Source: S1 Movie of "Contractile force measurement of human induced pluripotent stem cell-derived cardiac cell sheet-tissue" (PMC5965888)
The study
The authors grow cardiomyocytes made from human induced pluripotent stem cells (line 201B7, carrying a puromycin-resistance gene under an α-myosin heavy chain promoter) into confluent sheets on temperature-responsive dishes. They transfer the sheets to fibrin gel and build a device to measure their contractile force.

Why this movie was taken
It is part of the basic description of the cell sheets before transfer to fibrin gel. It shows puromycin-selected cardiomyocytes, seeded at 3 × 10^5 cells/cm2 on a serum-coated temperature-responsive surface and filmed there 7 days after seeding. No drug or electrical pacing is mentioned for this movie. It is a single phase-contrast view from an inverted microscope with a colour video camera; there is no fluorescent marker, so colour tints do not report any molecule. The frame interval, playback speed and scale are not stated, and no clock or scale bar is printed in the frames shown.

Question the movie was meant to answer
Does the cell sheet move while still attached to the dish, and if so, with what timing and in what directions across the field?

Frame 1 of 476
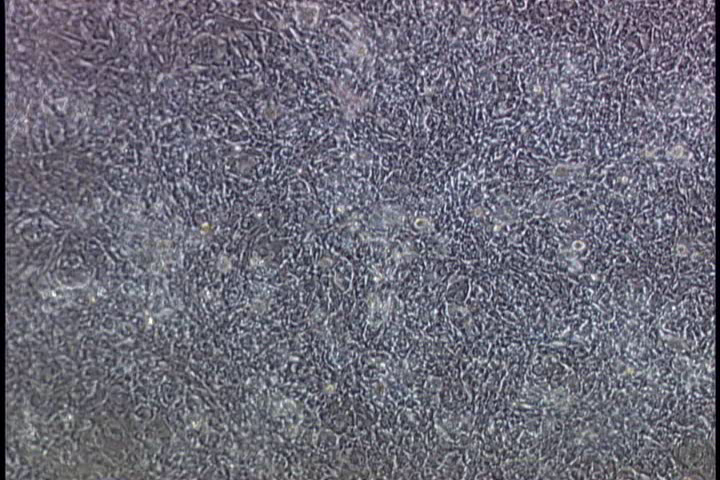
These human iPSC-derived cardiomyocytes have had a week to knit into a sheet on the temperature-responsive dish. Puromycin killed most cells not driving the α-myosin heavy chain promoter, so the survivors should be largely muscle. In such cultures generally, some cells depolarise spontaneously; current passes through gap junctions to neighbours, calcium enters through L-type channels and releases more from the sarcoplasmic reticulum, and myosin pulls on actin until calcium is pumped away. Adherens junctions and desmosomes pass that tension from cell to cell, while matrix adhesions to the serum-coated surface resist it. The movie asks whether the sheet can visibly deform against that anchorage without pacing, and whether its regions move together and in which directions.

Here the cells form a confluent layer, with refractile borders and textures packed across the field and no clear bare gaps. They share no overall orientation: short contours run every way, with only local swirls or streaks, so shortening would probably not follow one axis as in aligned ventricular muscle. A few round, bright-rimmed bodies are probably dead or loosely attached cells lying on the sheet. One frame cannot show whether the cells are relaxed or mid-contraction; it serves as the positional reference for later displacement.

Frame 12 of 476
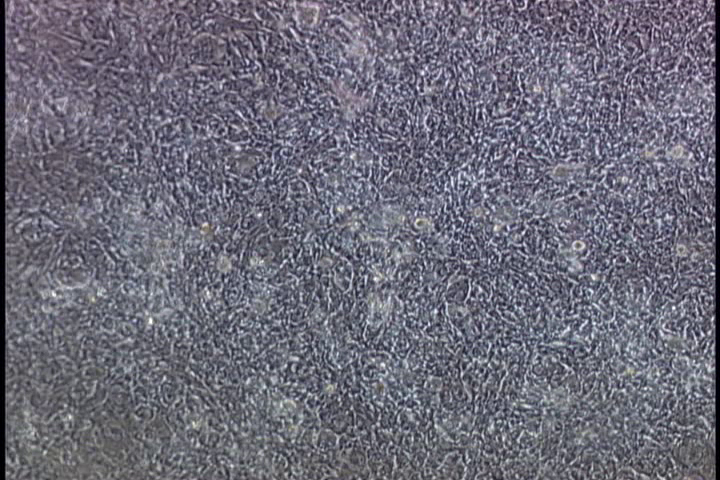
The sheet holds still over this interval, most simply read as cardiomyocytes resting between beats. The round bodies lying on the layer, the looped cell borders near the centre and the surrounding texture keep their positions and spacing, with no displacement that builds up or recovers beyond frame-to-frame flicker. No region shortens while its neighbours stretch, so there is no sign of a local contraction either.

In resting cardiomyocytes generally, cytosolic calcium is low, troponin–tropomyosin restrains myosin binding, and pacemaker-like cells drift slowly toward threshold. If this is ordinary video rate, eleven frames last under half a second, shorter than the pause between spontaneous beats in many iPSC-derived cultures. Stillness therefore does not show that the sheet is silent: weak shortening could also be hidden by its adhesion to the dish. The first frame now probably serves as a relaxed reference.

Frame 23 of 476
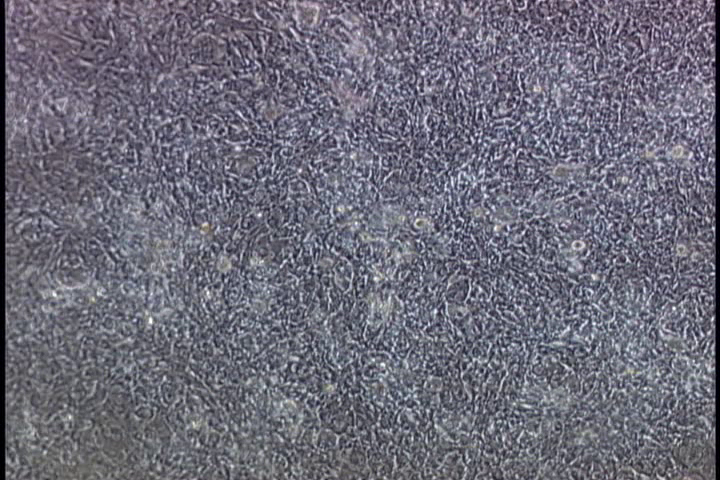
The cardiomyocytes start to contract at the very end of this interval. They rest until about frame 21; then, within a frame or so, small patches all over the view begin to shift, and by frame 23 they have covered nearly half of the distance they will reach. The movement is tiny, well under the width of a cell border, and the looped borders near the centre and the round bodies hardly show it.

A start this abrupt and this widespread is what gap-junction-coupled muscle should give: an action potential probably swept the sheet quickly, so calcium entered and was released from the sarcoplasmic reticulum in all regions at almost the same time, and myosin began pulling. Phase contrast reports only the resulting deformation, so the electrical and calcium steps are inferred. With no pacing mentioned, the trigger was probably a spontaneously firing cell or group. The still frames before it show the sheet at rest.

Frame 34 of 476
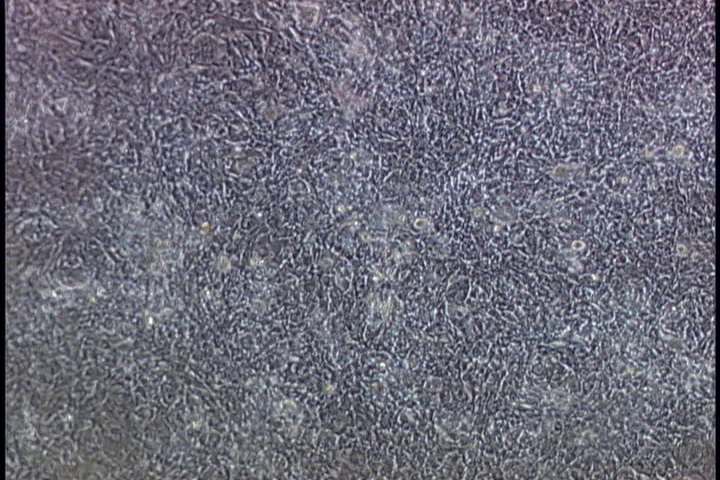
The sheet completes its contraction here. The cardiomyocytes shorten quickly at first and then more slowly, reach greatest displacement about ten frames after onset, near frame 32, and have only just begun to give way at frame 34. Nearly the whole view takes part, but the typical displacement is only about 0.05% of its width, and the most mobile patches reach about 0.15%.

The directions differ from patch to patch. Cells within roughly a twentieth of the view's width move together, while the next patch moves another way, so some areas converge and those beside them stretch by a few per cent. The view as a whole neither shifts nor shrinks. That fits muscle cells with no common axis, anchored to a stiff dish: stronger patches shorten at the expense of weaker neighbours, and the pulls largely cancel. Which cells are stronger cannot be seen. The looped borders near the centre lie in a quiet area, so stillness there says little about the rest of the sheet.

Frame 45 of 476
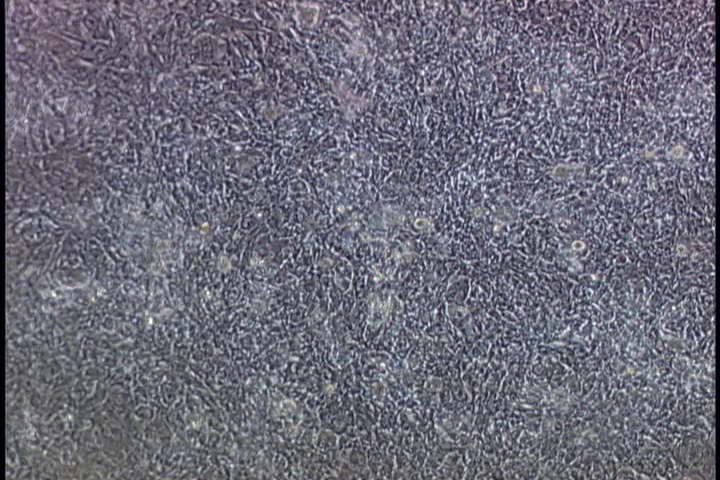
The cardiomyocytes relax through this interval. Displacement falls to half its greatest value by about frame 36 and to a quarter by frame 41; a slow tail of roughly one seventh remains at frame 45. The cells return toward the places they held before the beat, with no sign of lasting shortening.

In cardiac muscle generally, SERCA returns calcium to the sarcoplasmic reticulum and the sodium-calcium exchanger expels some, so myosin detaches; stretched neighbours and matrix adhesions then probably pull the cells back. The late tail could reflect slow calcium removal, viscous recoil or both, and phase contrast cannot separate them. The patches do not retrace the contraction exactly in step: midway through recovery the displacement pattern differs somewhat from the pattern at the peak, so some patches release earlier than others. Relaxation therefore looks less uniform across the sheet than the near-simultaneous start did.

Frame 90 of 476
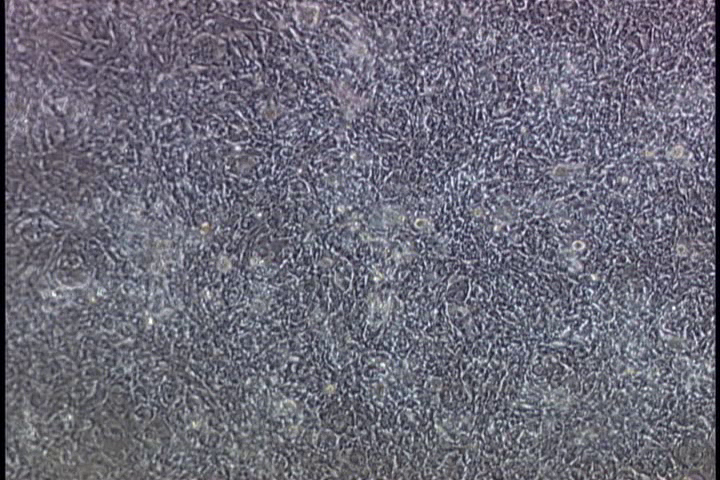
The sheet finishes relaxing, rests and then beats a second time. The tail of the first contraction is gone by about frame 55. A new contraction begins near frame 67, 45 frames after the first, peaks near frame 76, and has fallen to half by about frame 82; at frame 90 less than a tenth of the displacement remains. The same patches move in the same directions as before and by nearly the same amount.

That repetition shows that the pattern belongs to the tissue. Where each patch goes is probably set by fixed differences in cell strength, orientation and adhesion, which do not change from one beat to the next. The rest between beats would be the time when pacemaker-like cells drift back to threshold. If playback is real time at 30 frames per second, one beat every 1.5 seconds, about 40 per minute, would be ordinary for spontaneous cultures: control tissues in another iPSC-derived study averaged 42 (PMC12371756).

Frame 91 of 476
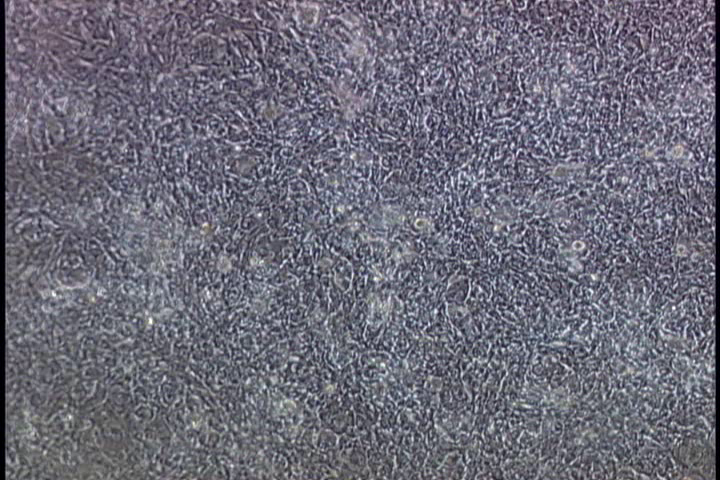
The cardiomyocytes are at the very end of relaxation, with only a trace of the second beat's displacement left, so this single step contains no contraction. Fine texture changes abruptly over the whole view and becomes slightly crisper, but no patch moves by more than the measurement noise.

A beat looks different: patches shift in their own fixed directions and take about ten frames to reach their furthest point. A one-frame change everywhere without displacement is best read as a refresh of the video encoding, so it carries no information about the cells. It should not be taken as softening by thickening muscle. Mechanically, the sheet is close to the resting geometry it held before the first beat.

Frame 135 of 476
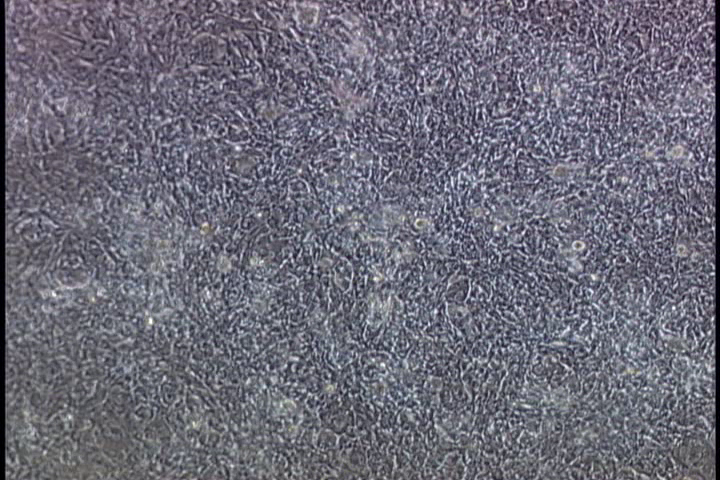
The sheet rests and then beats a third time. The cardiomyocytes stay still until about frame 111, contract to their greatest displacement near frame 121, and at frame 123 have barely begun to release; by frame 135 about one eighth of the displacement remains. The ring-shaped body and paired bodies are carried very slightly by the cells beneath them, too little to change their spacing noticeably.

The interval from the previous onset is again about 45 frames, and the patches move in the same mixed directions as in the first beat. A rhythm this steady without pacing suggests one dominant trigger capturing the tissue in view, although this view cannot show where it lies. Contraction takes about ten frames from onset to peak, while recovery has a long tail, the usual asymmetry when calcium is released quickly and removed more slowly. The stiff dish probably keeps shortening this small even as myosin develops tension.

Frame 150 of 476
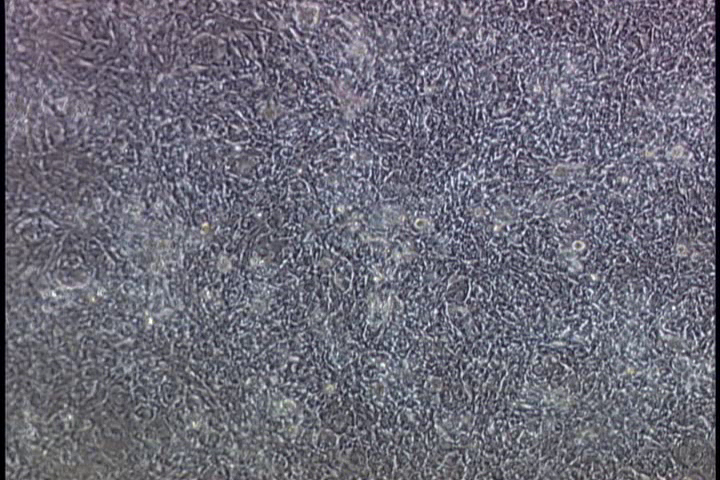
The cardiomyocytes complete their relaxation from the third beat and come to rest. About one eighth of the peak displacement is still present at the start of this interval; it fades slowly, and by frame 150 the patches are back at their resting positions to within the measurement noise. No new contraction begins.

Full recovery before the next beat means that the sheet is not building up contracture: calcium has probably fallen low enough for nearly all cross-bridges to let go, and the adhesions to the dish bring the cells back to the same places. The slow end of the recovery is smooth and happens in patches throughout the view. Small flickers of border sharpness on top of it are video effects and do not mark another twitch.

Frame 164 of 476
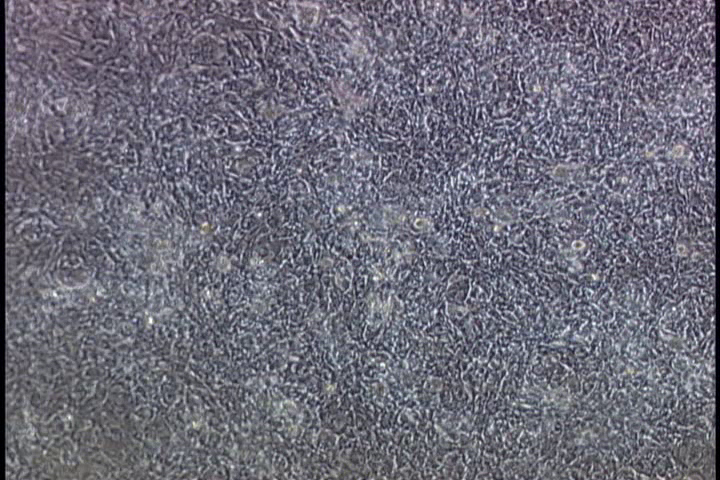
The sheet begins its fourth beat here and reaches almost full contraction. The cardiomyocytes rest until about frame 155, pass half of their final displacement within two frames or so, and are at or next to the peak by frame 164. Patches again converge and stretch beside one another in mixed directions, so the altered borders at frame 164 belong to contracting cells, though video encoding adds some flicker.

The onset falls 44 to 45 frames after the third, so the trigger remains regular. The fast rise shows that the cells in view start together, and the slower approach to the peak probably reflects cross-bridges working against stretched neighbours and the dish as shortening proceeds. At 30 frames per second the rise to peak would take about a third of a second, but the true frame interval is unknown. The ring-shaped and paired bodies keep nearly the same spacing because the displacement is so small.

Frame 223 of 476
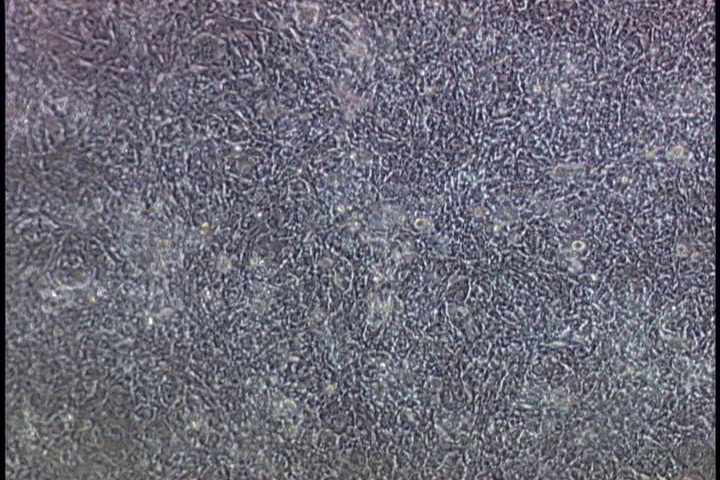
The sheet relaxes from its fourth beat, rests, and then completes most of a fifth. The cardiomyocytes return halfway by about frame 170 and are fully at rest by frame 191. The next contraction starts near frame 201, peaks near frame 210, and is about one sixth from complete recovery at frame 223. Its size matches the earlier beats, and its patches move in the directions seen before.

The resting positions after the fourth beat match those before it, so calcium removal and elastic recoil are resetting the cells each time. The rhythm, still about 45 frames, leaves a pause with no movement between the end of one relaxation and the next onset. During that pause pacemaker-like cells would be depolarising toward threshold, which phase contrast cannot show. No patch beats by itself during the pause, and that now means something, because the same regions are seen to contract together.

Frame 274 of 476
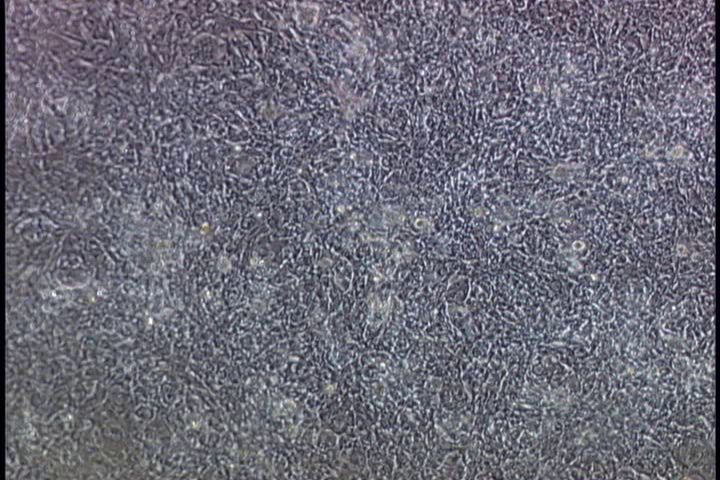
The sheet finishes relaxing from its fifth beat and then makes a complete sixth. The cardiomyocytes begin to contract near frame 245, reach the peak near frame 254, are still mostly contracted at frame 258, and lie at rest by frame 272. The 44-frame interval and the displacement match the earlier beats, and no gap opens between cells.

Repeated pulling without tearing or peeling shows that cell junctions and adhesions to the dish withstand the force. It also suggests that the culture surface is in its cell-adhesive state: in related work, iPSC cardiac sheets are released from this kind of dish by cooling to 20 °C (PMC5371992). Attachment is probably what keeps each beat small and scatters its directions, since cells can move only by compressing or stretching neighbours that are also held down. At frame 274 the sheet is in the pause between beats.

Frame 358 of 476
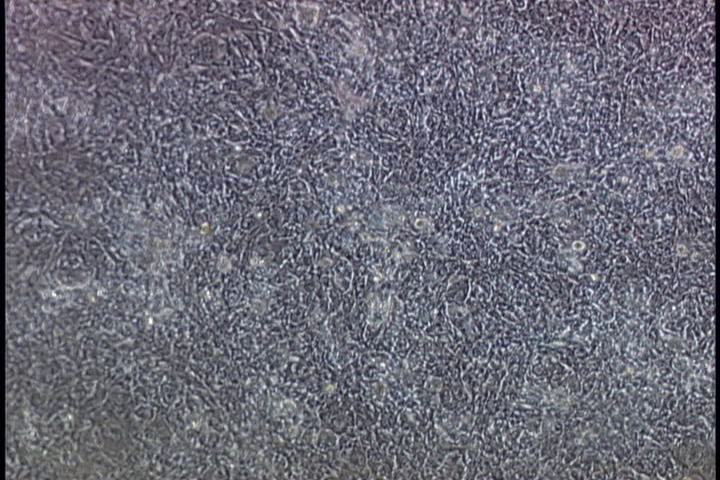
The sheet beats twice more, its seventh and eighth contractions. The cardiomyocytes start to contract near frame 290 and again near frame 335, peak about ten frames later each time, and return to rest between them; at frame 358 the second has nearly finished relaxing. Neither timing nor amplitude shows rundown, and the sheet stays confluent.

Force balance explains much of why the beats are so hard to see. When coupled cells pull together, a border tugged equally from both sides barely moves even while myosin builds tension, so displacement appears only where neighbours are unequal in strength, stiffness or timing. The movement fits this: patches that converge lie beside patches that stretch, and these changes cancel over the view. The looped borders near the centre scarcely move, while patches elsewhere shift several times further, so local stillness is poor evidence that cells there are not contracting.

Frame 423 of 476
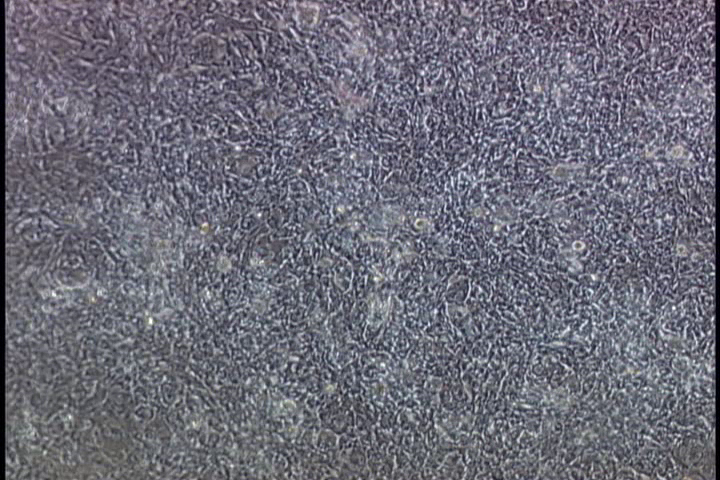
The sheet makes its ninth beat: the cardiomyocytes contract from near frame 380, peak near frame 390, and are almost fully relaxed by frame 408. At frame 423 they are still close to rest, with the next beat due by the rhythm so far. The resting positions have not drifted by more than the measurement noise.

The patches in view start moving within about one frame of each other, with no steady delay from one side of the view to the other. That fits well-coupled muscle. In other iPSC-derived monolayers, activation travels at about 9 to 23 centimetres per second (PMC7844414, PMC7511828), so if this view spans a millimetre or so, a wave would cross it in about a hundredth of a second, too fast to resolve at ordinary video rate. Near-simultaneous onset therefore argues against a long conduction delay, but cannot show which way excitation runs or where it begins. Relaxation is spread over nearly three frames, so the cells let go less uniformly than they start.

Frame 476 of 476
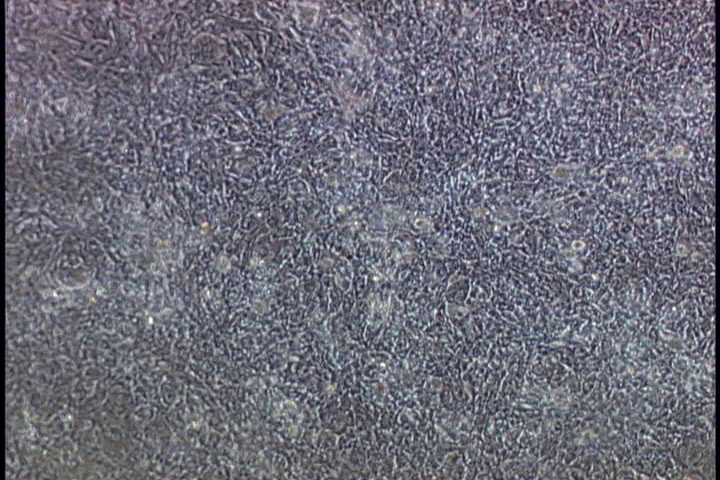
The sheet completes its tenth beat and ends the movie in the middle of its eleventh. The cardiomyocytes contract from about frame 424, peak near frame 433, and are at rest by frame 462. They contract again from frame 469, and at frame 476 they stand at about 95% of full displacement, so their relaxation is not recorded. The changed borders in the last frame are contracting cells in the same mixed pattern of directions as the first beat.

The tissue therefore keeps a steady rhythm to the end: onsets stay 44 to 45 frames apart and the peak size varies by only a few per cent. No tearing, detachment or lasting contracture accompanies this work. The rest positions late in the movie match those near its start, which shows that the adhesions act as a stable elastic restraint. Softer fibrin would probably let the same myosin force produce more shortening.

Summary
The cardiomyocyte sheet beats regularly while attached to the dish. Ten complete contractions begin near frames 22, 67, 112, 156, 201, 245, 290, 335, 380 and 425; an eleventh begins near 469 and is cut off close to its peak. Each rises to its greatest displacement in about ten frames, stays above half of it for about 13, and has a tail that fades some 25 to 30 frames after onset. With no pacing mentioned, pacemaker-like cells probably trigger each beat. Calcium would then let myosin shorten the cells, and calcium removal and elastic recoil would restore their positions.

The movement is very small, typically about 0.05% of the view's width, and it differs between patches, so it is easily missed between single frames. Frames 1, 12, 150 and 274 are at rest; 45, 90, 135, 223 and 358 catch late relaxation; 34, 164 and 476 are near full contraction. The one-step change at frame 91 is a video effect. The sheet stays confluent, without detachment or lasting contracture.

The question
Yes, the attached sheet moves. The rhythm is 44 to 45 frames per beat. If playback is real time at 30 frames per second, that is about 1.5 seconds, or 40 beats per minute, but the rate is unstated. Patches across the view start within about one frame of each other, with no steady delay from one side to the other. Relaxation is more spread out, over nearly three frames.

The directions are mixed. Cells within roughly a twentieth of the view's width move together, neighbouring patches move other ways, and the net shift of the view is only about an eighth of the average local movement. Converging patches lie beside stretching ones. The pattern repeats almost exactly from beat to beat, which rules out vibration of the whole stage or random video noise as the explanation. The view cannot show the pacemaker's position or the path of excitation.

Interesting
First, the beat interval hardly varies over ten intervals. This could mean one stable pacemaker region drives all the cells in view. I am confident of the regularity and of the near-simultaneous start, but not of the source. Calcium or voltage mapping could locate it, and blocking the funny current with ivabradine would test one pacemaker mechanism.

Second, contraction starts almost together but relaxation is staggered, and every patch still returns to its resting place. Patches may differ in calcium removal, or weaker ones may be stretched until stronger neighbours let go. In another iPSC-derived sheet, relaxation also followed a different spatial course from contraction (PMC7511828). I am fairly confident of the stagger, less so of its cause. Simultaneous calcium imaging and displacement tracking, with slowed SERCA, could separate the explanations.

Third, the mixed directions suggest that neighbouring cells pull against one another on the rigid dish, so little movement of the whole results. In the companion movie of a sheet on fibrin gel, the tissue moves visibly as one body in a common direction. Magnification, culture age and the free edge differ there, so the comparison is only qualitative. It suggests that the support, as well as cell orientation, limits how local contractions add up. Comparing random and aligned sheets on dish and on fibrin would test this.

